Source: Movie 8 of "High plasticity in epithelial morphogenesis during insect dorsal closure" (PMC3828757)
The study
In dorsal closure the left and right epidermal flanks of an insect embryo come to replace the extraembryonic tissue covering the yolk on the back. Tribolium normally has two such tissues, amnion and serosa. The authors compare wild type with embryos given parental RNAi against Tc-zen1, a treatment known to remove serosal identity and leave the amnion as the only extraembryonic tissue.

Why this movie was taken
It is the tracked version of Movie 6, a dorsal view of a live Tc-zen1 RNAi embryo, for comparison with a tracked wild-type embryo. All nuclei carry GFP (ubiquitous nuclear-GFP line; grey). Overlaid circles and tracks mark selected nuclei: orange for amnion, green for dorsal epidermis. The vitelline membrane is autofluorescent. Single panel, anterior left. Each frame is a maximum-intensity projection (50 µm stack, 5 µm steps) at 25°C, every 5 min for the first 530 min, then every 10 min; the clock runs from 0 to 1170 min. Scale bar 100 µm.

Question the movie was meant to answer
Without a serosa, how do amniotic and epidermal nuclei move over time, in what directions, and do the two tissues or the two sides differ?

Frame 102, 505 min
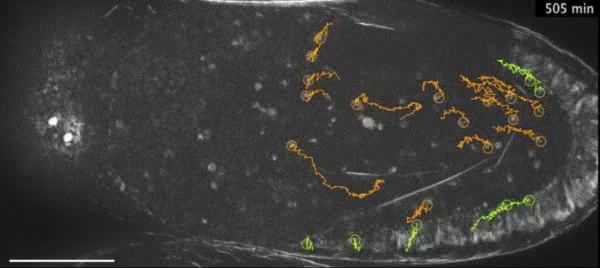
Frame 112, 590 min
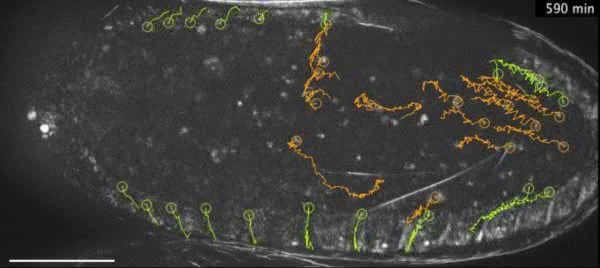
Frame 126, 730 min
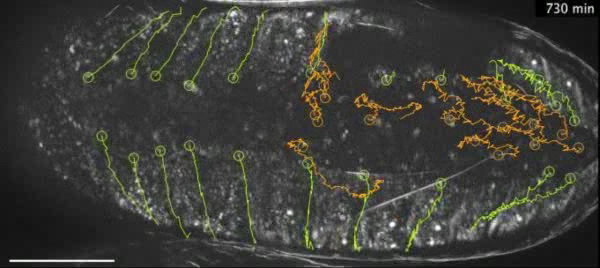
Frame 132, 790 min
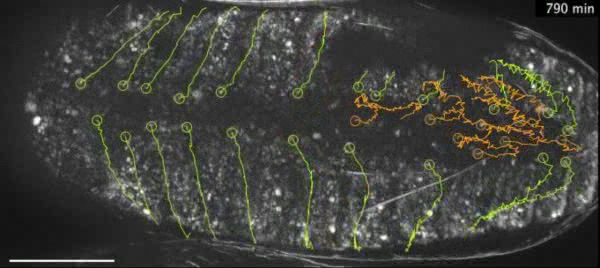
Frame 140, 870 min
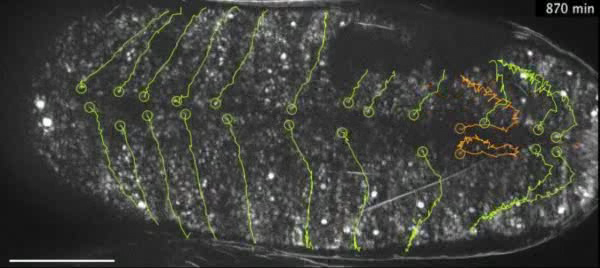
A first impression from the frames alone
A chain of elongated nuclei lined up end to end sweeps toward the midline at the front of the opening. Seen: about three to five spindle-shaped nuclei lie in one oblique file from about 540 min and recur at 590, 630, 680 and 730 min. The file moves toward the midline and headward, ahead of the nearest tracked epidermal nucleus, and fades into scattered nuclei near the midline by about 780-790 min. At 630 min a faint arc of small nuclei continues it around the front of the opening, so the rim that the earlier notes called lost by 590 min seems to persist as a front margin. No equally clear file is visible on the opposite flank. Known: cells elongate along a tissue boundary under tension, as beside actomyosin cables in fly dorsal closure. Inference: this may be a tensile boundary between amnion and head or thoracic epidermis that helps draw in the front of the opening. Stretched amniotic nuclei at the edge of the resorbing bulge are the alternative. The nuclei are untracked and carry no tissue label.

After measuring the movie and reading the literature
Aligned nuclei mark the front closing rim
In one beetle embryo lacking one of its two membranes, three nuclei near the front rim of the closing back become stretched and stay lined up as they move toward the midline; a similar line can be seen in normal embryos, and nothing here tests whether the row pulls.

No tissue label, actin marker, z-stack or cutting experiment exists for this movie, so what the row is, and whether it pulls, cannot be tested here.

In the beetle Tribolium the flanks close over the yolk while the amnion shrinks. The source paper describes the flank edge as straggling, with no organised leading row. The first reader saw a file of spindle-shaped nuclei at the front of the opening after Tc-zen1 RNAi and suggested a tensile boundary.

A file is there, in one embryo and on one flank. In the untracked version of the same recording, its nuclei keep their order from about 540 to 730 min while moving toward the midline and headward. From 630 to 710 min, 17 of 21 shape readings of three nuclei exceed the image's 90th percentile and 20 of 21 point along the file; a fourth, trailing nucleus is round. Earlier, at 540-600 min, only 1 of 9 readings is elongated, so the first reader's early start is not supported for shape. Against shuffled shapes the file stands out in 5 of 12 frames and is the strongest chain in 3.

Its tissue is less certain. At 540 min it continues the line of tracked epidermal nuclei and first moves much like the nearest one. Later it moves about a third less and lies headward of it. A thin line is visible by eye at the corresponding rim in two wild-type embryos, suggesting ordinary anatomy, but the automatic search found it in 0 of 11 wild-type frames, and the lateral RNAi movie does not show it.

I favour a boundary or epidermal row at the head/first thoracic rim, at about even odds. The chief rival is the anterior end of the cardioblast row, which the paper shows as a single row with actin cables. In trunk close-ups its cells are broad across the row, unlike these nuclei, but the head end is not shown. Stretched amnion also remains possible, since amniotic tracking was poor.

The paper does not mention the file in the parts read; Figs 2, 6, 7 and S1 were known only from legends. What is left as new is small: three nuclei stretched along the front rim. Crossing the nuclear line with cardioblast or amnion GFP, in several embryos, would settle identity; cutting the row would test tension.

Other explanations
1) Anterior end of the cardioblast row (about 25%). For: the paper's only organised single row, spanning the flank, with two actin cables, more visible from the surface later. Against: in the trunk its cells are packed like ladder rungs, broad across the row (Fig. 3A3, S2C), and it is subepidermal and set back. Its form beside the head is not shown, so this is not excluded.
2) Stretched amniotic nuclei near the bulge (about 20%). For: amniotic cells near active tissue elongate, and later zen1 RNAi amnion has actin fibres parallel to the flanks. Against: a similar line by eye in wild type without the bulge; amniotic nuclei are described as faint and rearranging. The motion contrast is weak: one well-matched in-field spot (168,139), tissue unverified, moved (-12,-3); the others matched at 0.35-0.79.
3) Nuclei at different depths aligned only in projection (about 5%). Against: joint motion and kept order. It cannot be closed without the stack.
4) Vitelline streak or overlay (excluded): it moves, resolves into nuclei and is in the untracked film.
5) Foreshortening may contribute to the change in length and shape; neighbours are mostly rounder.

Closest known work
Nearest: PMC3828757 (source, opened). Same stage and tissues; it shows a single cardioblast row with actin cables, teardrop edge cells elongated roughly across the edge, and elongated amniotic cells near the crease. Left as new: three nuclei elongated along the front rim, not described in the parts read.
PMC4117572 (opened by keyword): a GFP line lighting the cardioblast row through closure, a way to test rival 1.
PMC11274815 (opened by keyword): cardioblasts delimit the extraembryonic area after Tc-zen1 RNAi; no front-rim file in the passages read.
PMC4786423 (opened by keyword): amnion-GFP line and membrane withdrawal; no front-rim file in the passages read.
PMC5851697 (abstract only): Megaselia three-tissue closure; mentions the Drosophila epidermal actomyosin cable.

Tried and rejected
Whole-image chain search in wild type: 0 of 11 frames gave the rim line; many top hits were static vitelline membrane, so it is a weak negative, but it is a negative. Patch tracking of in-field nuclei mostly failed (0.35-0.79), as did epidermal patches (0.50-0.66). Log-peak tracking jumped between nuclei in seed A and at early frames. Spacing list in a check mixes nuclear identities after frame 113 and was not used as evidence of shortening or stretching. Automatic reading of green circles failed. Lateral Movie 5 gave no clear file.

